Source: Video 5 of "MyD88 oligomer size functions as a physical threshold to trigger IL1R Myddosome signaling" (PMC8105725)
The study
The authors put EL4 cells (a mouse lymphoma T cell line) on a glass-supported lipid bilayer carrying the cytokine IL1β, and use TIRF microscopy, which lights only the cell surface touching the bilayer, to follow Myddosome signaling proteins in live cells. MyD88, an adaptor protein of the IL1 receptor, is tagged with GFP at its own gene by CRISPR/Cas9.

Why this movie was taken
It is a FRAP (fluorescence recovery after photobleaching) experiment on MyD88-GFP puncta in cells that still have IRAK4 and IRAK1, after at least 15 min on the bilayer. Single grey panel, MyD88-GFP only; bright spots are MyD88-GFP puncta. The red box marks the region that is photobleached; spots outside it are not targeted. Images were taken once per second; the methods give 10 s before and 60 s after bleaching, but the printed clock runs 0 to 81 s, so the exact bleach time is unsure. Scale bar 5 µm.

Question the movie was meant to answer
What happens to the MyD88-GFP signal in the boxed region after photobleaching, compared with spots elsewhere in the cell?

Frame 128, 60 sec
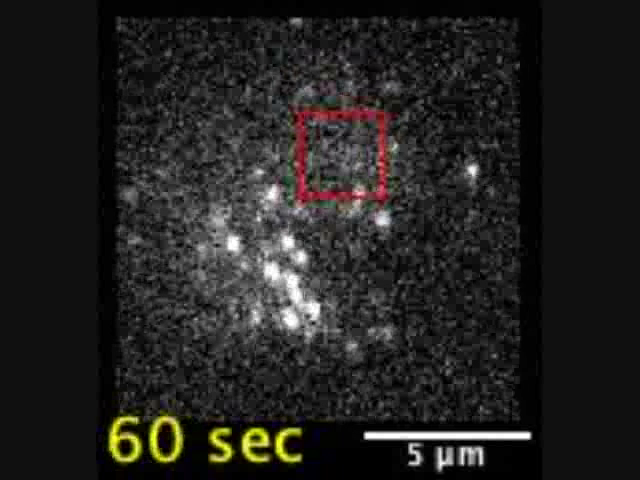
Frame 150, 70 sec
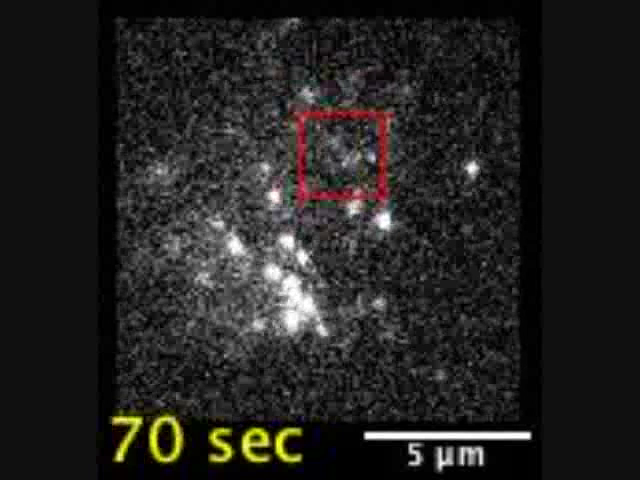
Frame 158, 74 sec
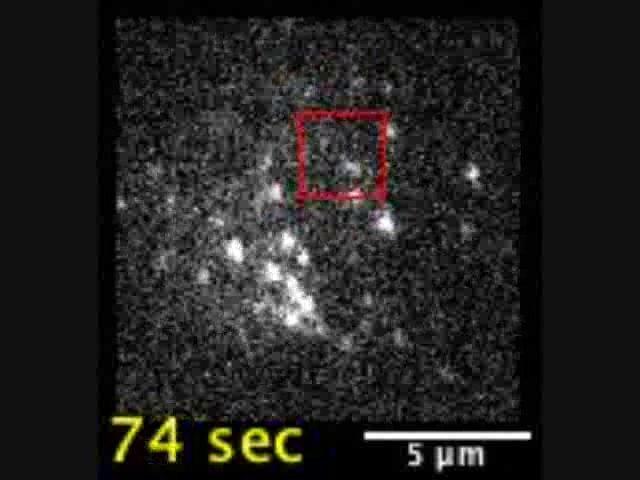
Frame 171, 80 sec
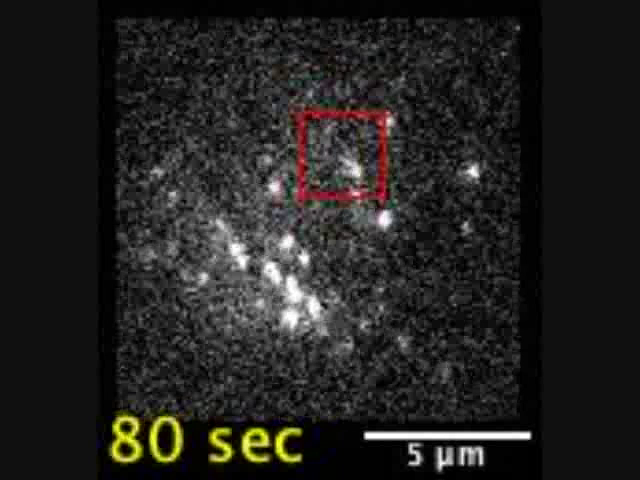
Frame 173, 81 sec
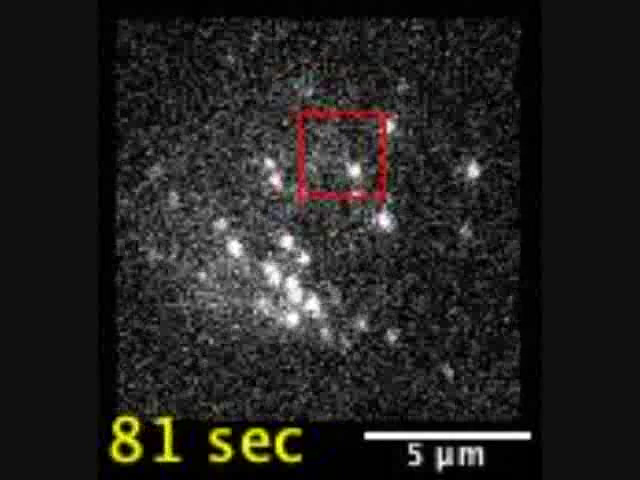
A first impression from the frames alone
One bleached MyD88 site abruptly regains a compact punctum about a minute after the bleach. Seen: signal holds at this site from about 71 sec, is a compact punctum by 75-76 sec, and stays to 81 sec within roughly 0.1 µm of the lost position. The two companion sites stay dark. Inference: a late, step-like gain does not look like smooth first-order exchange. It fits capture of an unbleached assembly, renewed growth on the old complex, or new nucleation at the same receptor cluster. An averaged FRAP curve would read this as a partial mobile fraction.

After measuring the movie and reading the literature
One bleached signaling spot brightens late
In the one cell shown, one of three bleached MyD88 spots slowly regained about a fifth of its light and then, 63-65 seconds after bleaching, turned into a bright spot at the same place; the movie does not show where that light came from.

Myddosomes are compact signaling assemblies built where the IL1 receptor has gathered its ligand. The authors bleached MyD88-GFP puncta to ask whether finished complexes swap molecules, and concluded that they do not. The first reader saw one bleached site light up late.

First, what cannot be tested: ligand was not imaged, old and new MyD88 look alike, nothing above the TIRF layer is visible, and this is the only FRAP movie. The count is 1 of 3 bleached puncta, in 1 cell.

What is seen: after the bleach at clock 11, the lowest punctum falls from about 202 to 36. It returns to about 75 from clock 32 and jumps to about 170 at clock 74-76, holding to the end. The late spot lies about 0.04 µm from the lost one. Colour channels agree and unbleached spots are steady. Smooth curves describe it worse than steps. The pre-bleach peak is clipped, so the 83% return is an upper limit. The reader was right about the late jump and wrong that signal began only at 71 s.

What is inferred: unbleached MyD88 gathered or assembled near the old site. During clock 30-39 this site was the brightest part of the box, while its companions were unremarkable. Among 8 large jumps in the cell, it alone had no bright punctum within half a micron beforehand. Figure 2C shows MyD88 arriving late on lasting ligand clusters, and both births measured in Video 2 took only seconds.

What counts against: signal within 0.5 µm rose, so gathering from inside that radius is not enough, although gathering from about 1 µm remains open. The other 7 large jumps are explained by puncta moving, so movement is the usual cause here and my earlier examples of unbleached births are withdrawn. Backward tracking excludes a bright arrival but could not see a dim one. Nearby spots drift by 0.2-0.5 µm, so the positional match is only suggestive.

The source does not show the event. Figure 5A is this cell, but its last crop is at about clock 71, just before the spot condenses. The 61-cell mean stays under 20%. IRAK4-knockout assemblies recover differently, over minutes. Nothing here contradicts stable complexes: a late jump at one site is not exchange. It shows only that the last seconds of this movie depart from its legend at one spot. Longer two-colour recordings, analysed site by site, would show whether it recurs.

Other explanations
1. Arrival of an unbleached punctum from the side or from above: about 25%. For: puncta move, fuse and split (Fig. S2 F,G), and 7 of 7 other large jumps can be explained by movement. Against: nothing as bright as the control spot (about 140-180) tracks in. But linking backwards gives a mean of 100, no better than random empty starts (median 93, mean 105), so a dim arrival, or one from above, cannot be excluded. The punctum below was still present when the new spot was bright.
2. Growth of the bleached complex by added MyD88: about 10%. For: same place, and a slow rise first. Against: most light comes in a few seconds; 2 of 3 sites do not do it; growth-type recovery in IRAK4-knockout cells (Fig. 7A) is mostly gradual over minutes.
3. Subunit exchange in a finished Myddosome: under 3%; wrong shape, companions stay dim.
4. Artefact: about 2%; colour channels and controls argue against it.
Chance placement: 4 quiet places became bright late (this site and 3 others). At random over 44,003 quiet pixels, one would fall within 4 px of any of the three sites about 1.4% of the time (hand calculation). It ignores crowding and was made after seeing the event, so it understates chance.

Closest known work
PMC8105725 (opened) is nearest: same cell, same bleach. It reports no recovery within 60 s, formation on IL1β clusters, fusion and fission, and recovery in IRAK4-knockout super-assemblies. Left as new: one late, site-level return in a cell with IRAK4 and IRAK1, 63-65 s after the bleach, outside the plotted window.
PMC10561168 (opened, passages): same EL4 system; Myddosomes coalesce, some merge and then split. Explains how light could gather; no bleach-and-return event in the passages read.
PMC5825206 and PMC11168745 (opened, passages): TLR4 Myddosome formation and lifetimes; no return at a bleached site in the passages read.
PMC4040925 (abstract only): pre-assembled blocks exchanging at focal adhesions; distant analogue.

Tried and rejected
Compression streak: rejected. Focus or brightness change: rejected. Smooth recovery: disfavoured. Light from the dim punctum below: not supported by timing.
Reader's claim that signal holds only from about 71 s: corrected; the plateau starts near 30-33.
Withdrawn: my statement that (225,220) and (188,274) show the same kind of late gain. Existing puncta were within 0.5 µm, so movement explains them. The slower, dimmer (276,203) rise (about 45 to 116 over about 20 s) remains as one possible unbleached birth in this cell.
Tests without power: backward tracking of dim puncta; the first cell-wide jump search, whose cut-off of 100 excluded this site itself (92.6) and was rerun at 45; the birth search of a check, which excludes sites with earlier dim signal; Video 1, only 3 late births, each with IL1β already at the 92nd-98th percentile. Video 6 was not measured.

